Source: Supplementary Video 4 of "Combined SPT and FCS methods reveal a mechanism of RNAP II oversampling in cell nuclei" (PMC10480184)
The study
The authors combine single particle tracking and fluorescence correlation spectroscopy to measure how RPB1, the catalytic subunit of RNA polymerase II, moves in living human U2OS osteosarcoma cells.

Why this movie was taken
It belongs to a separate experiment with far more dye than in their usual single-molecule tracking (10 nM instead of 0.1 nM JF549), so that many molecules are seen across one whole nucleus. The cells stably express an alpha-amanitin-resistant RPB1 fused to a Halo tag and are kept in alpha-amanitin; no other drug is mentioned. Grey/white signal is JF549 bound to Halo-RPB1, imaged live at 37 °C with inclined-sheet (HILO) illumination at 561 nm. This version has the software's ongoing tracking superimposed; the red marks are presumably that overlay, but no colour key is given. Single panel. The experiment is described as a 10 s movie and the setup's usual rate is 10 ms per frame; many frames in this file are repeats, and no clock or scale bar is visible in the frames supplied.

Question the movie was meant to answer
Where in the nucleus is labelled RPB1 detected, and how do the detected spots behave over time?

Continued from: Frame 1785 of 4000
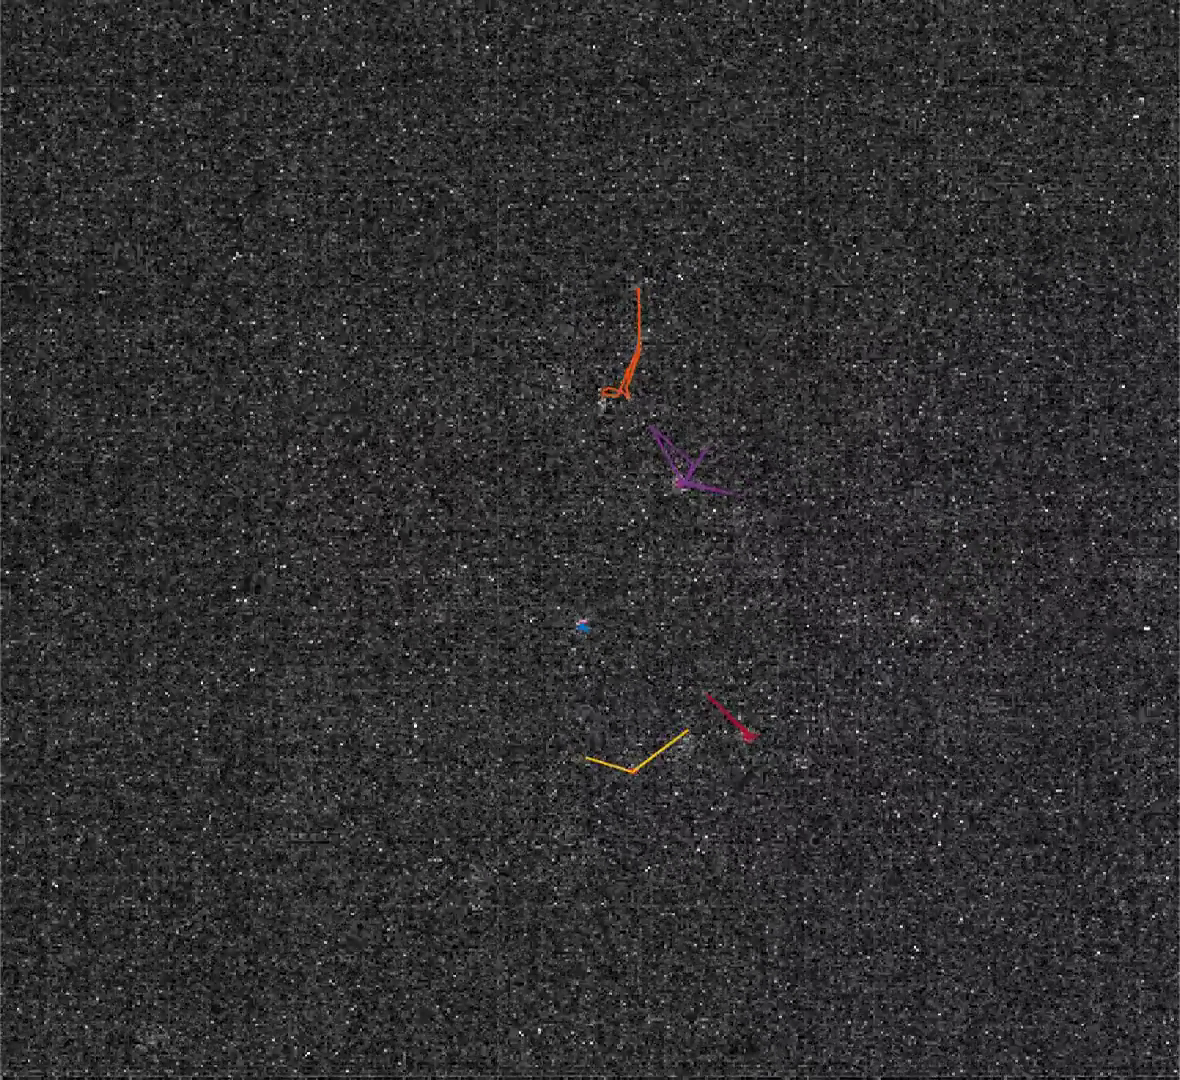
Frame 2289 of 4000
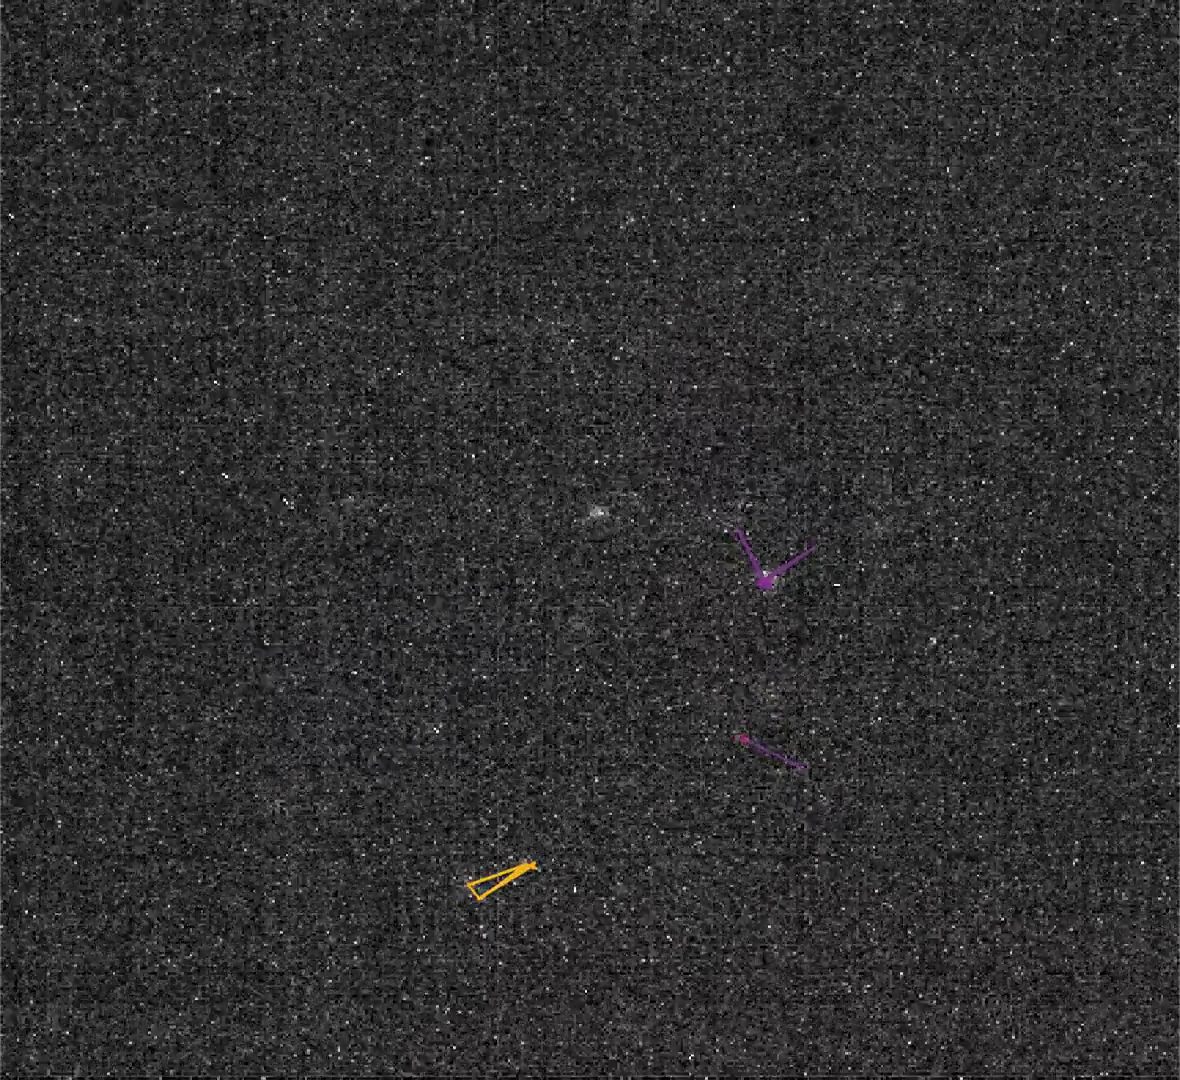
RNA polymerase II now shows held sites that are easier to separate, because few labelled neighbours remain. In the lower right, RPB1 recurs near one site across this roughly 1.3 s interval (if the file spans 10 s). Tracks repeatedly join it to a point nearby, yet at times both points hold a spot simultaneously, so two chromatin-held polymerases explain these links better than one shuttling molecule.

RPB1 above centre holds a position for about 0.55 s before being lost. This position lies several spot widths from the bright site of the previous interval, so it is probably a different polymerase at another locus rather than the same one returning. New sites in the lower centre and right of centre then recur under successive tracks, while the site below centre fades to faint haze at most.

Bright, untracked RPB1 also appears briefly at scattered places on the left. Fresh molecules entering the focal plane, or dyes recovering from dark states, could supply these. Detection is therefore sparse but still replenished, and lost spots do not measure release.

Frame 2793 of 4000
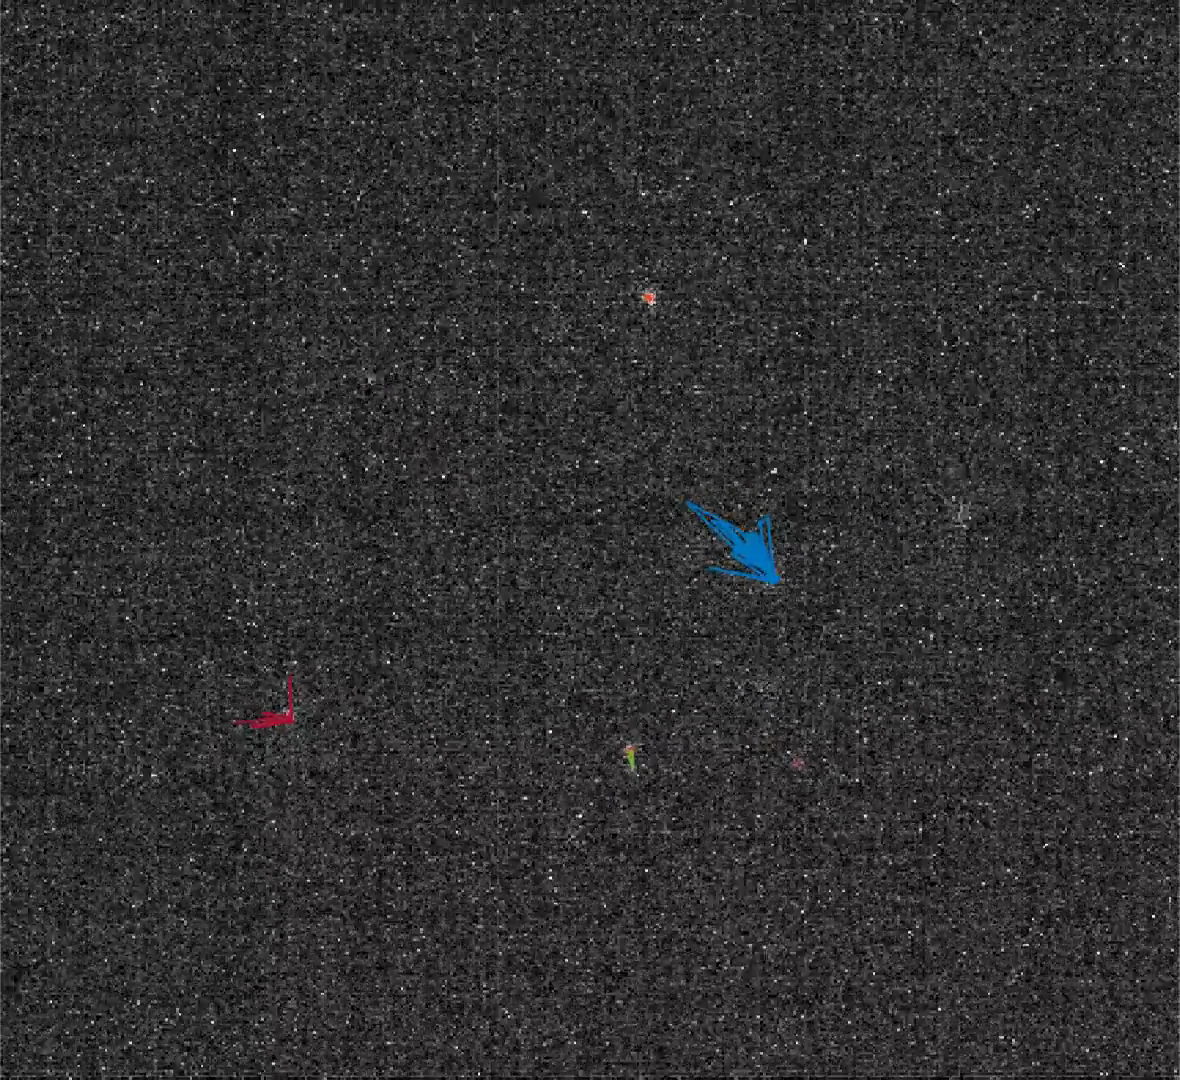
RNA polymerase II is still held at a few sites about 7 s in, if the file spans 10 s, and fresh RPB1 keeps becoming visible elsewhere. Right of centre, RPB1 recurs near one position through this roughly 1.3 s interval under successive tracks, although by the end the track covers its spot. Chromatin holding is likely, with longer apparent occupancy than many failed promoter attempts measured elsewhere, but elongation remains unproven. The later track repeatedly links this site to points on its upper-left side, suggesting neighbouring RPB1 or false detections rather than one polymerase shuttling.

Below centre, RPB1 goes undetected briefly and then recurs with short steps, as a blinking dye on locally moving chromatin or a replacement molecule would. A left-flank site brightens midway and lasts about 0.4 s. In the lower nucleus, faint RPB1 remains after its track ends, so a lost track again does not mark release. Hazy right-flank signal probably reflects moving or defocused molecules.

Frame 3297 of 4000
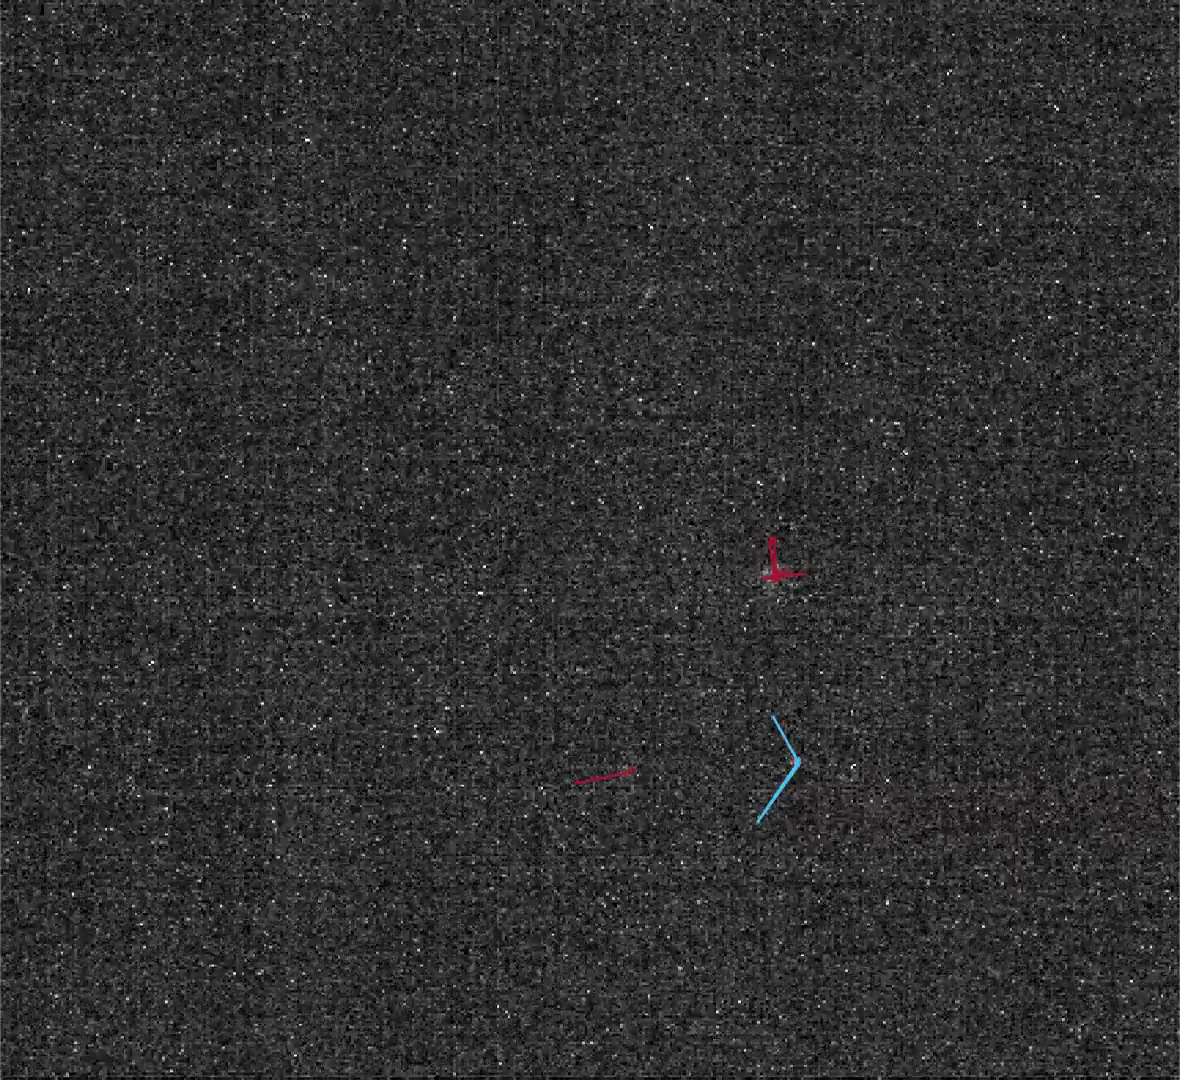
RNA polymerase II keeps a few sites occupied to about 8.2 s, if the file spans 10 s, while other RPB1 spots come and go. RPB1 above the centre holds one position for about 0.8 s of this roughly 1.3 s interval before its track ends, and faint signal there later leaves release unproven. A new site left of centre recurs for about 0.4 s, while a bright spot below the upper site appears only briefly, consistent with a shorter stop, a passage through focus or dye switching.

Two familiar sites lose and regain detection without really going dark. Right of centre, RPB1 weakens to haze and then recurs at its old position; at the lower-right site the track lapses although dim signal persists across the whole interval. Dim polymerases held near the detection limit explain both better than departure and rebinding, though exchange with another molecule at the same site cannot be excluded.

The right-of-centre track now links in different directions, often to points without a clear spot, making false detections likelier than the neighbouring RPB1 suggested earlier.

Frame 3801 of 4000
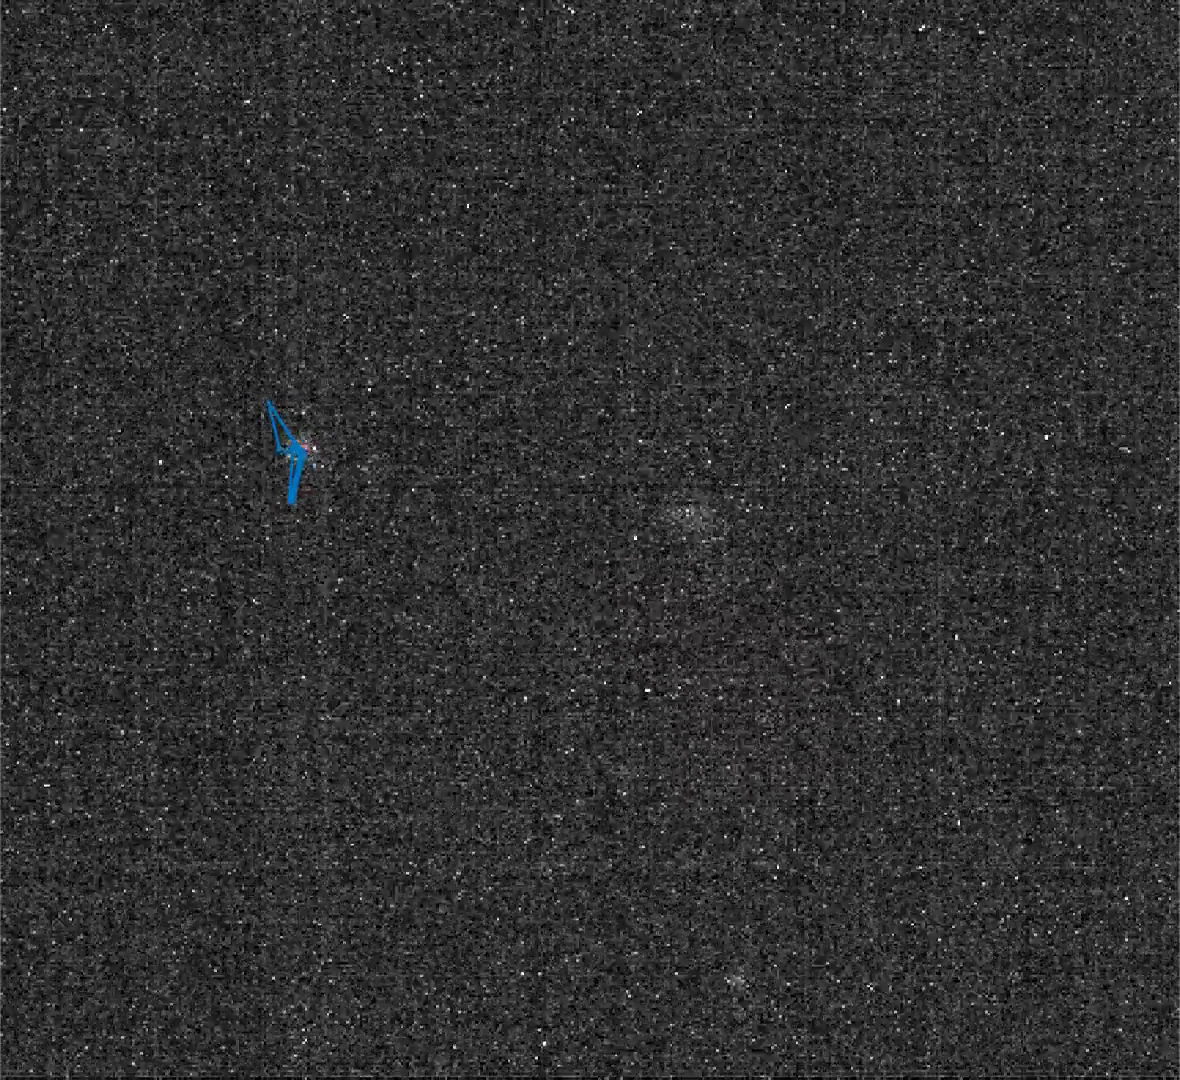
RNA polymerase II loses two of its last familiar held sites by about 9 s (if the file spans 10 s), keeps a third only dimly, and still yields newly visible RPB1 elsewhere. RPB1 right of centre recurs for about 0.5 s before its signal is lost, and the lower-right site ends abruptly after about 0.7 s. Each loss fits a single dye bleaching, but release or focus loss would look the same. Below centre, RPB1 recurs under successive tracks for about 1 s; after those tracks end, faint signal continues at the same place, so polymerase there is probably still held.

Fresh signal behaves in two ways. A left-flank RPB1 spot now carries a track that keeps returning to it, probably a newly visible chromatin-held polymerase whose longer segments are false links. Above centre, a bright compact spot is followed about 0.2 s later by a broad haze slightly lower, as a diffusing or defocused molecule would produce, though these may be different polymerases. In the lower left, RPB1 likewise appears compact and then hazier nearby, without a track. The mobile pool is thus probably undercounted by these tracks.

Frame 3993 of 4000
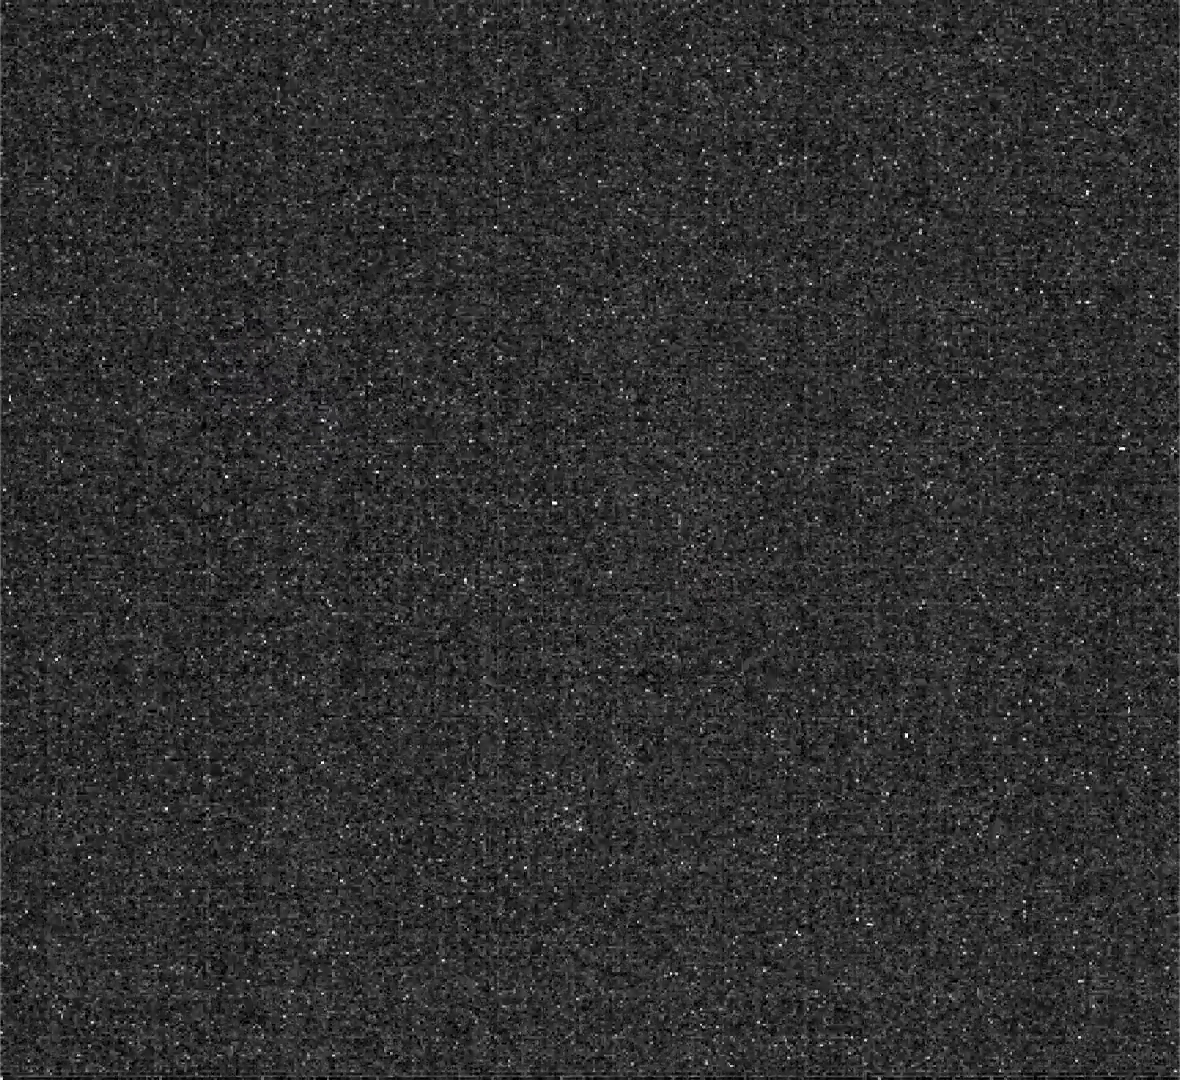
RNA polymerase II on the left flank proves less fixed than the previous note suggested. Over roughly 0.3 s (if the file spans 10 s), RPB1 signal shifts outward and upward by about five spot widths in stops and jumps: one compact spot stays put, is next seen two to three spot widths away, and stays put again. So one molecule held on chromatin at a fixed site no longer fits. A polymerase moving between brief stops is possible, but successive neighbouring molecules would look similar, especially as the track is replaced repeatedly. After the last stop the compact spot gives way to a broad haze beside it, which then fades. Release into diffusion or drift out of focus would produce this; simple bleaching of the dye would not, unless the haze is another molecule.

Just below the centre, RPB1 recurs near one site for under 0.1 s along short, curling paths, then a spot appears closer to the centre under another track. This could be local motion or a second molecule. Compact spots elsewhere flash without tracks.

By the end, at about 10 s, no clear RPB1 spot or track remains. Faint signal persists low in the nucleus at the below-centre site, probably still a held polymerase. After the long decline, mostly bleached JF549 explains the dark nucleus better than collective release; polymerase is presumably still present but unseen.

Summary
RNA polymerase II, seen through Halo-RPB1, is known to alternate between diffusing through the nucleoplasm, binding chromatin briefly, often in failed promoter attempts, and engaging genes for longer. Times here assume that the file's 4000 frames span 10 s. The tracks gain at least five steps in seven file frames, so few frames are repeats; at 10 ms per exposure all times would be about four times longer.

At the start, RPB1 appeared as dozens of separate spots across the presumed nucleus. Over the first 1.5 s, two behaviours coexisted: some RPB1 recurred at fixed sites, probably held on chromatin, while hazes and groupings above and around the centre and on the right flank formed and dispersed, often within 0.2 s. Two lower left sites lasted about 1.2 and 1.4 s, and sites on the upper left and upper right flanks gave recurring signal from the first frames for about 3.8 and 4 s, though replacement by other molecules was never excluded.

Detections fell from the first frames and were sparse from about 2 s, most likely because JF549 bleached. A few dim sites persisted far longer: one in the lower right until about 9 s, and one below centre until the end. Fresh spots kept appearing until about 9.9 s. At 10 s almost no RPB1 was detectable, although the polymerase itself presumably remained.

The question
The movie answers this partly. Location is fairly clear: frame 1 shows RPB1 spots across a broad oval, presumably the nucleus, without one dominant cluster. The rounded dim area left of centre stayed nearly empty of spots, and a companion movie of the same nucleus that accumulates signal keeps it dark, so a nucleolus is likely, but no marker confirms it. A few spots lay outside.

Behaviour is less clear. Some spots recur in place (frames 129–777, and about 1–1600 on the upper flanks), while others flash, blur or shift (225, 3801, 3993), consistent with held and mobile molecules. Spoked tracks in frames 169 and 609 probably join different molecules, so they do not measure diffusion. Bleaching, defocus and the uncertain frame time prevent residence times from being read, and nothing separates promoter binding from elongation.

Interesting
First, RPB1 crowds above and around the centre repeatedly formed and dispersed (frames 169–777), sometimes beside a lasting spot. This could be a transient polymerase cluster, but the crowds passed within about 0.2 s, or under 1 s on the slower scale, whereas clusters at the β-actin gene in mouse fibroblasts last about 8 s (PMC4929003); confidence is low, because dense labelling produces chance overlap. Compare recurrence with randomised positions, and image RPB1 with a labelled nascent RNA.

Second, dim sites below centre and in the lower right lost and regained their tracks (frames 1785–3801), yet averaged signal at each persisted for more than 5 s. Held polymerases near the detection limit are the simplest reading, and could include elongating ones; persistence is fairly certain, its cause is not. Measure JF549 blinking and bleaching on immobile Halo-H2B, and label RPB1 with two dyes to detect exchange.

Third, RPB1 on the left flank shifted outward in stops and jumps over 0.3 s, then gave way to a broad haze (3801–3993). This could be one polymerase hopping between brief stops before release, or successive neighbours; confidence is low. Repeat with sparse labelling and three-dimensional tracking, using H2B to measure chromatin motion.

